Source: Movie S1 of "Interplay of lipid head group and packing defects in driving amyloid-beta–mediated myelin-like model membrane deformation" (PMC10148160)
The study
The authors make giant unilamellar vesicles (GUVs) from different lipid mixtures, incubate them with Aβ-40 peptide for up to 24 h, and test how lipid composition affects peptide binding, mobility and membrane shape. There are no cells.

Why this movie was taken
It is one of a set of fluorescence recovery after photobleaching (FRAP) recordings on three membranes at 12 and 24 h. This one is listed as DOPC/BSM/cholesterol (4:4:2) at 12 h. Single confocal view at the vesicle's equatorial plane. Green is Aβ-40 (2.5 µM, doped with 10% HiLyte Fluor 488-labelled Aβ-40); the rhodamine-PE lipid label (red in the paper) is not seen in the frames supplied. The white circle marks the region of interest, nominal radius 2.2 to 2.4 µm. The protocol is pre-bleach images at low laser power, bleaching for 30 s at full power, then imaging at low power for several seconds. No clock or scale bar is visible in these frames; the frame interval is not given, and many frames are repeats.

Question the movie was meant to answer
Is the Aβ-40 bound to this membrane mobile or immobile, judged by whether and how far green signal returns in the circle after bleaching?

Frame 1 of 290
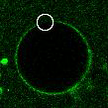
A giant vesicle of DOPC, sphingomyelin and cholesterol, about 21 µm across if the circle has its nominal radius, stands in for a myelin-like membrane, and after 12 h Aβ-40 coats its surface. The labelled peptide traces a thin, nearly circular rim, while a weaker haze outside shows a pool still in solution. The lumen is dark, so the bilayer has kept detectable peptide out and remains closed to it.

In other work, mixtures like this can separate into sphingomyelin- and cholesterol-rich ordered domains and DOPC-rich fluid ones (phase separation of DOPC/sphingomyelin/cholesterol vesicles, PMC5509002). The rim here is uneven, stronger on one flank and along the bottom; without the lipid label, that cannot be assigned to domains. A diffuse patch of peptide outside the lower flank, and compact bright bodies nearby, are probably aggregates or peptide-coated lipid debris.

FRAP asks whether the bound peptide moves. Single peptides or small oligomers could refill a bleached patch by sliding along the bilayer or exchanging with solution; a cross-linked or aggregated coat would leave it dark.

The bleach has very probably already happened. Bound peptide inside the circle is down to about a tenth of that on the far side, and it rises gradually on both flanks over several micrometres, a notch centred on the circle. The wide shoulders could come from stray laser light or from mobile peptide draining into the spot during the 30 s bleach. No pre-bleach level is shown.

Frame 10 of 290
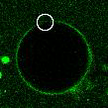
The membrane-bound Aβ-40 may already be returning to the circled segment. The faint trace of peptide where the bilayer crosses the circle is still hard to see, but it has risen from about a tenth to roughly a quarter of the level in the far coat. That is a gain larger than the usual scatter, though in one new exposure it needs confirming. The rest of the coat keeps its shape and its uneven pattern, brightest on the same flank.

The surroundings are moving. The compact peptide-rich body beside the vesicle has shifted slightly toward it, and another at the edge of view has moved or been replaced, so these are probably unattached aggregates or coated lipid debris carried by diffusion or slow flow. The diffuse patch at the lower flank stays against the membrane, which suggests it is tethered or adsorbed there. The vesicle itself holds its position, and its lumen remains dark, so the bilayer is still keeping detectable peptide out.

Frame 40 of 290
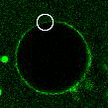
The bound Aβ-40 is beginning to refill the circled segment. Over three new exposures, a faint arc along the bilayer there carries about a third of the peptide found in the far coat, against about a tenth at the start. It is still weak and speckled, and it wavers from one exposure to the next, but the higher level holds in all three. The lumen side of the circled bilayer does not brighten with it, so this is peptide on the membrane rather than a general rise in background. Both halves of the arc fill about equally, with no bright front advancing from either side, so sliding along the bilayer and binding from solution both remain possible.

The compact body beside the vesicle wavers and ends slightly farther from the membrane, so its earlier approach was probably random jostling or flow rather than attraction. At the lower flank, a bright spot stays on the membrane while the haze beyond it changes shape and looks more separate, suggesting a firmly attached aggregate with looser material around it. The lumen remains dark.

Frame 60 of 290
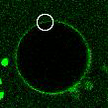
The bound Aβ-40 goes on returning to the circled segment, slowly and unevenly. In the first of two new exposures the trace falls back into speckle; in the second it forms a thin, broken line carrying a little under half the peptide of the far coat, its highest level so far. The rim just beside the circle has changed little over the same stretch, so the circled bilayer is closing the gap with its neighbours. The dip and rise are about what noise in so weak a line would give, and only the upward trend across exposures carries information. The coat beyond the circle keeps its coarse pattern, strongest on the same flank, so the peptide shows no large-scale redistribution around the vesicle.

The compact body beside the vesicle slides along the membrane without touching it, while others come further into view behind it, consistent with free material carried by diffusion or slow flow. By contrast, the bright patch on the lower flank and the hazy cluster just outside it stay in place, so the cluster may be loosely tethered rather than free.

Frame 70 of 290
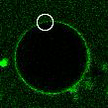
The circled segment holds the Aβ-40 it has regained, at a little over two fifths of the far coat and nearly three quarters of the dimmer rim on either side. A faint, broken trace follows the bilayer there, no stronger than before, while the rim on one side can now be followed almost to the circle's edge. This is effectively one new exposure, and the peptide rim looks sharper and more even all round, including far from the circle, so small changes in focus affect how continuous the line appears. The whole vesicle has shifted slightly sideways, so a little different membrane may also lie in the circle.

The compact body beside the vesicle has moved away and the two behind it have left view, supporting free drift. The bright patch on the lower flank moved little relative to the membrane, as expected of an attached aggregate, while the hazy cluster outside it looks more diffuse.

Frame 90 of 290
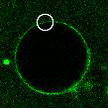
Labelled Aβ-40 now marks the circled bilayer more continuously, and the segment is about half way to its surroundings. The trace was faint and broken in the first of two new exposures; in the second it forms a thin, nearly unbroken line with roughly three quarters of the peptide on the adjoining rim, but still under half of that in the far coat. The flicker between exposures is noise-sized, so the gain in this interval alone is small, yet the level is several times that at the start. Peptide sliding in or binding from solution could supply it. In other work, molecules diffusing freely in fluid bilayers cross a few micrometres within seconds; whether this return is slower than that depends on the frame interval, which is unknown.

The far side of the coat has also brightened by about a tenth since the start while the haze in solution has not, which could be peptide still binding or a slow change of focus.

The compact body beside the vesicle returns toward the membrane without attaching, and its smaller profile probably reflects tumbling or drift through the focal plane. The lower-flank patch and its hazy neighbour persist, favouring adsorption and loose tethering.

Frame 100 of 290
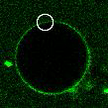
The circled bilayer keeps the Aβ-40 it had regained without adding to it. The thin line is broken again in this one new exposure, but its peptide content is unchanged within the scatter, at a little over two fifths of the far coat. The rim next to the circle on the weaker side has strengthened, and peptide can now be followed right up to the circle's edge. The bleached shoulder therefore seems to be filling as well as the centre, as expected if bound peptide is being replaced across the whole bleached stretch, though one exposure of so faint a rim is only a hint.

The compact body beside the vesicle comes closer to the membrane and looks elongated toward it, but a dark gap remains, so it has not bound; tumbling could explain the new outline. Another body enters more fully at the far edge of view, again consistent with free drift. The lower-flank patch stays on the membrane, and the lumen remains dark.

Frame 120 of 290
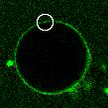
Aβ-40 takes a clear step back onto the circled bilayer. Over two new exposures the line strengthens to a little over half of the far coat and about four fifths of the rim beside it, the highest so far, and it stays there in both exposures. Both halves gain; the half nearer the stronger flank looks slightly sharper, but by no more than the usual scatter, so the pattern does not show from which side peptide arrives. Even filling would fit binding from solution, and would also fit lateral diffusion across a spot this small. The rim elsewhere looks sharper too, and focus may add to the change, but the circled segment gains on the far coat as well as brightening with it.

The compact body beside the vesicle becomes rounder and moves up to the membrane, with only a faint gap left. It may be making contact, but the bilayer does not bend and peptide does not visibly spread from it, so attachment is unproven. The lower-flank patch stays put, and the lumen remains dark.

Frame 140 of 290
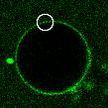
The circled bilayer keeps its regained Aβ-40. Over two new exposures the trace looks first like a thin line and then like a row of dots, yet its total stays a little over half of the far coat and ends close to nine tenths of the rim beside it. Breaking into dots is therefore how noise appears in a faint line, not a loss of peptide. Peptide that stays after returning is what replacement of bleached molecules by labelled ones would give, and a fully fixed coat would not. The strongest flank remains clearly brighter, but it also lies outside the bleached stretch.

The compact body beside the vesicle did not dock: it slides along the membrane, then looks elongated with a clear dark gap. Yet it has lingered here while the body at the far edge has left view again, so an unseen, loose lipid or peptide tether is possible, as is slow local diffusion. The lower-flank patch and nearby haze persist, and the lumen remains dark.

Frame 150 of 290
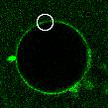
The compact peptide-rich body now reaches the vesicle: the dark gap has closed and its bright end meets the Aβ-40-coated rim, in effectively one new exposure. It may be docking, or simply lying against or overlapping the membrane within optical resolution. The bilayer neither bends nor buckles there, the rim on either side does not brighten, and the lumen stays dark, so nothing suggests fusion, leakage or peptide spreading from it. Earlier approaches reversed, so persistence will be the test.

The circled bilayer again carries a thin, fairly continuous trace of peptide instead of dots. It holds about three fifths of the peptide in the far coat and four fifths of that on the adjoining rim, so the segment is now more refilled than empty and is keeping what it gained.

The lower-flank patch now bulges more distinctly from the membrane while staying anchored, as expected of an adsorbed aggregate that can shift or turn through the focal plane.

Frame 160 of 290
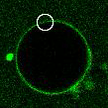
The compact peptide-rich body has come off the membrane, so its contact was not stable docking. In effectively one new exposure, it rounds up and a dark gap reopens. The Aβ-40-coated rim it touched is smooth and no brighter, so the body left no detectable peptide patch and drew out no visible membrane tether. It was probably touching weakly and reversibly, or only overlapping the rim optically as it tumbled.

Within the circle, the peptide line looks clearer in the half toward the stronger flank and more scattered in the other, but the two halves differ by no more than the usual noise. The segment as a whole stays at a little over half of the far coat, unchanged within the scatter, so most of the bleached peptide has been replaced by labelled peptide but the level is not rising in this interval.

The lower-flank patch bulges less but stays anchored, while its hazy neighbour becomes more compact without joining it.

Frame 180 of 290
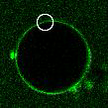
Labelled Aβ-40 now traces almost the whole circled bilayer. Over two new exposures, the segment holds about three fifths of the peptide in the far coat and about nine tenths of that on the rim just outside, so the notch left by the bleach is nearly level with its surroundings. Bound peptide is therefore being replaced, by sliding or from solution, rather than fixed in place. Part of the match arises because the adjoining rim on the stronger side has itself dimmed in the second exposure, so focus or noise still contributes to the detail. The far coat has meanwhile become about a quarter brighter than at the start without any rise in the surrounding haze.

The compact body returns to the same stretch of membrane, first joined by a short bright bridge, then lying flattened alongside with a narrow gap. The facing rim brightens locally, perhaps from transferred peptide or optical overlap. Repeated return favours a weak, reversible tether over wholly free drift, but the bilayer does not bend and the lumen stays dark.

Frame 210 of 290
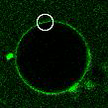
The circled bilayer stays close to its surroundings and creeps upward. Over three new exposures its Aβ-40 goes from about three fifths to seven tenths of the far coat and nearly matches the rim on either side in all three. The line looks complete, then broken, then complete again, but those changes in pattern are noise; the amount of peptide does not fall with them. The segment stays below the strongest flank, which never belonged to the bleached stretch, so that difference does not measure an immobile fraction.

The compact body turns end-on and touches the membrane through two new exposures, its longest contact yet, then detaches with a dark gap. The rim it touched is now dim, so the local brightening I noted was probably optical overlap rather than transferred peptide. Contact followed by release fits weak, reversible adhesion, without bending or visible leakage.

The lower-flank patch ends more compact and flattened along the bilayer, probably turning or settling while anchored.

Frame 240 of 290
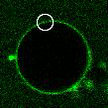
The circled bilayer keeps its regained Aβ-40 and is near a plateau. Over three new exposures its content moves between about three fifths and three quarters of the far coat, a range set mostly by noise, and it ends level with the rim just outside even though the line looks dotted. The rim beside the circle is filled almost to its edge on both sides, so little of the bleached notch remains. A largely fixed coat would still show it.

The compact body turns while held off the membrane, then rejoins the same stretch through a short, bright neck. The facing rim brightens as it did before, and that earlier brightening did not last, so optical overlap is again the simpler explanation than peptide transfer. Its repeated return strengthens the case for a weak, flexible tether of lipid or peptide, though none is resolved while it is apart. The bilayer does not bend and the lumen stays dark.

The lower-flank patch fades, then reappears as a smaller bright spot, as expected of an anchored aggregate moving through the focal plane.

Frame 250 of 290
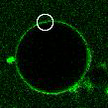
The circled bilayer carries a thin, nearly continuous line of Aβ-40, in effectively one new exposure. It now slightly exceeds the rim just outside and reaches about four fifths of the far coat, its highest level so far, though a single exposure this far above the last few probably includes noise or focus. The rim elsewhere looks smoother too. The stronger flank and lower rim are still brighter.

The compact body stays joined to the membrane by a narrow neck while it shifts along the surface and looks larger and brighter, probably turning or rising into focus. The facing rim is now dim despite the contact, which further favours optical overlap over peptide transfer for its earlier brightening. The membrane there lies about 0.2 µm farther out, but the opposite side moves the same way, so the whole vesicle has shifted and nothing shows the body pulling on the bilayer. The lumen stays dark.

The lower-flank patch broadens along the bilayer, consistent with an anchored aggregate turning through the focal plane.

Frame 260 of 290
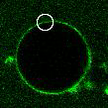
The compact body loosens from the membrane again: the narrow neck is gone and a slim gap separates the body from a smooth, unbent peptide rim. In effectively one new exposure, it also dims and opens into an irregular, hooked shape. It is therefore probably a lumpy or flexible cluster of aggregate and lipid rather than a single compact particle, although turning partly out of focus would look similar. Its release again leaves no peptide patch. The vesicle as a whole shifts back slightly, with no local recoil of the membrane where the body let go.

The circled bilayer keeps a thin Aβ-40 trace, but it is fainter, back to about three fifths of the far coat. Returned peptide has no reason to leave so fast, so the drop and the peak before it are probably both noise or focus around a steady level. The anchored lower-flank patch looks tighter against the bilayer, and the lumen stays dark.

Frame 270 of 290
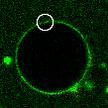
The compact body draws farther from the membrane, leaving a wide dark gap, and becomes round and bright again in effectively one new exposure. So quick a return to a compact form weakens my reading of the hooked shape as a loose, flexible cluster; a lumpy body tumbling, refocusing or moving during the scan explains it more simply. The facing peptide rim stays smooth and unbent, with no patch or strand left behind, so a tether remains unproven.

Aβ-40 in the circle shows best as a short, thin line from the middle toward the stronger flank, with fainter, scattered signal in the other half. The difference is only slightly beyond the usual noise, and the segment as a whole stays at a little under two thirds of the far coat, so the plateau continues. The stronger flank looks thinner, but its peptide signal falls by only a few per cent, within its usual flicker.

The lower-flank patch remains anchored but reshaped along the bilayer, and the lumen stays dark.

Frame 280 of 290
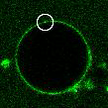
The bound Aβ-40 in the circled segment holds its level. In effectively one new exposure, its trace shows a small bright bead near the middle and a thin line toward the stronger flank, joining the rim outside. The other half looks fainter, but over its whole length it carries as much peptide as the first. At a little under two thirds of the far coat and about four fifths of the rim beside it, the segment is neither gaining nor losing. The bead could be a small cluster of peptide passing through, or noise. The stronger flank brightens slightly again, within its usual flicker.

The compact body drifts farther from the membrane, dimmer and more ragged, as expected if it is turning or leaving focus. This second step away, with no strand visible, weakens the tether I favoured earlier; weak, reversible contact or local drift is enough. The facing rim looks broken, but no more than its usual flicker. The lower-flank patch remains anchored, and the lumen stays dark.

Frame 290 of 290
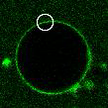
The Aβ-40 coat ends the movie with a thin, nearly continuous line across the circled bilayer, in effectively one new exposure. The segment stands at about four fifths of the far coat and matches or exceeds the rim just outside, against about a tenth of either at the start. This last value is a high one, as an earlier peak was, and two thirds of the far coat is a fairer estimate of where the segment has settled. Most of the bound peptide here has therefore been replaced, by sliding along the bilayer or exchange with solution, and is not fixed on this time scale. The strongest flank stays brighter, but it lay outside the bleached stretch, so the difference need not be an immobile fraction. Without a pre-bleach level or frame interval, neither the exact mobile fraction nor its speed can be given.

The compact body becomes rounder and moves slightly back toward the membrane without touching it, consistent with local drift. The lower-flank patch loses its bright outer spot yet remains anchored, and its hazy neighbour rounds up. The vesicle ends round with a dark lumen, so bound peptide has caused no visible deformation or leakage during this recording.

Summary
Aβ-40 coats a giant vesicle of DOPC, sphingomyelin and cholesterol, while unbound peptide remains in the surrounding solution. A bleached segment can refill if labelled peptide slides along the bilayer or exchanges with solution; fixed peptide would leave it dark. The movie holds 30 distinct exposures, one per ten frames, and opens after the bleach: bound peptide in the circle is about a tenth of that in the far coat, in a notch several micrometres wide. It then refills, quickly at first and later more slowly, to about a third by frames 20–40, a little over half by 110–120, and about two thirds over the last ten exposures. The line often breaks into dots and re-forms, but that is noise around a rising curve (peaks at 250 and 290, a drop at 260). The notch all but disappears: the circle ends level with the rim beside it. The far coat also brightens by about a quarter, while haze and lumen do not. A compact body touches the membrane reversibly (150, 190–200, 240–250), and a patch stays anchored below. The vesicle remains round and its lumen dark. Times are frame numbers only.

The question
Largely mobile at 12 h, in the sense that most bleached peptide is replaced. Circled peptide rises from about 0.1 to about 0.95 of the adjoining rim, and from 0.1 to about 0.7 of the far coat (means of the last five exposures). An exponential fit gives a half-time of about 9 exposures. The adjoining rim was itself partly bleached and the far coat was always uneven, so the true mobile fraction lies somewhere around or between these values. The movie does not settle the route. Both halves fill evenly, with no advancing front. Measured against the brightening far coat, the rim 7–12 µm away falls while the circle fills, as lateral flow would give, but uneven binding or a tilt in focus could do the same. Without a frame interval there is no diffusion coefficient. The same measurement shows recovery in the 12 h recordings with PIP2 and of the myelin-like membrane, while the 24 h recording of this mixture reaches only about half of its far coat, though that vesicle drifts and is dimmer.

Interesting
1. The peptide coat is uneven, thicker on one flank and the lower rim. The dim arc around the circle is the bleach and fills in; the rest persists, and the far side gains more than the near side. It could reflect lipid domains, local peptide clusters, continuing binding or a tilt in focus. The unevenness is fairly certain, its cause is not. Image the lipid label and a domain dye together in three dimensions, and record an unbleached vesicle for as long.

2. A compact peptide-rich body repeatedly touches and leaves the same membrane stretch, with no lasting peptide patch or bending. It could adhere weakly, be held by an unseen tether, or merely drift locally. Contact is moderately sure, adhesion unsure. Track it in three dimensions with lipid labelling and compare its motion with inert beads.

3. The lower-flank patch stays anchored while its outline changes, with a hazy neighbour close by. It could be an adsorbed aggregate or peptide-coated lipid debris; anchoring is likely, identity uncertain. Stain with thioflavin T, check for lipid, and bleach the patch to compare its recovery with that of the thin coat.

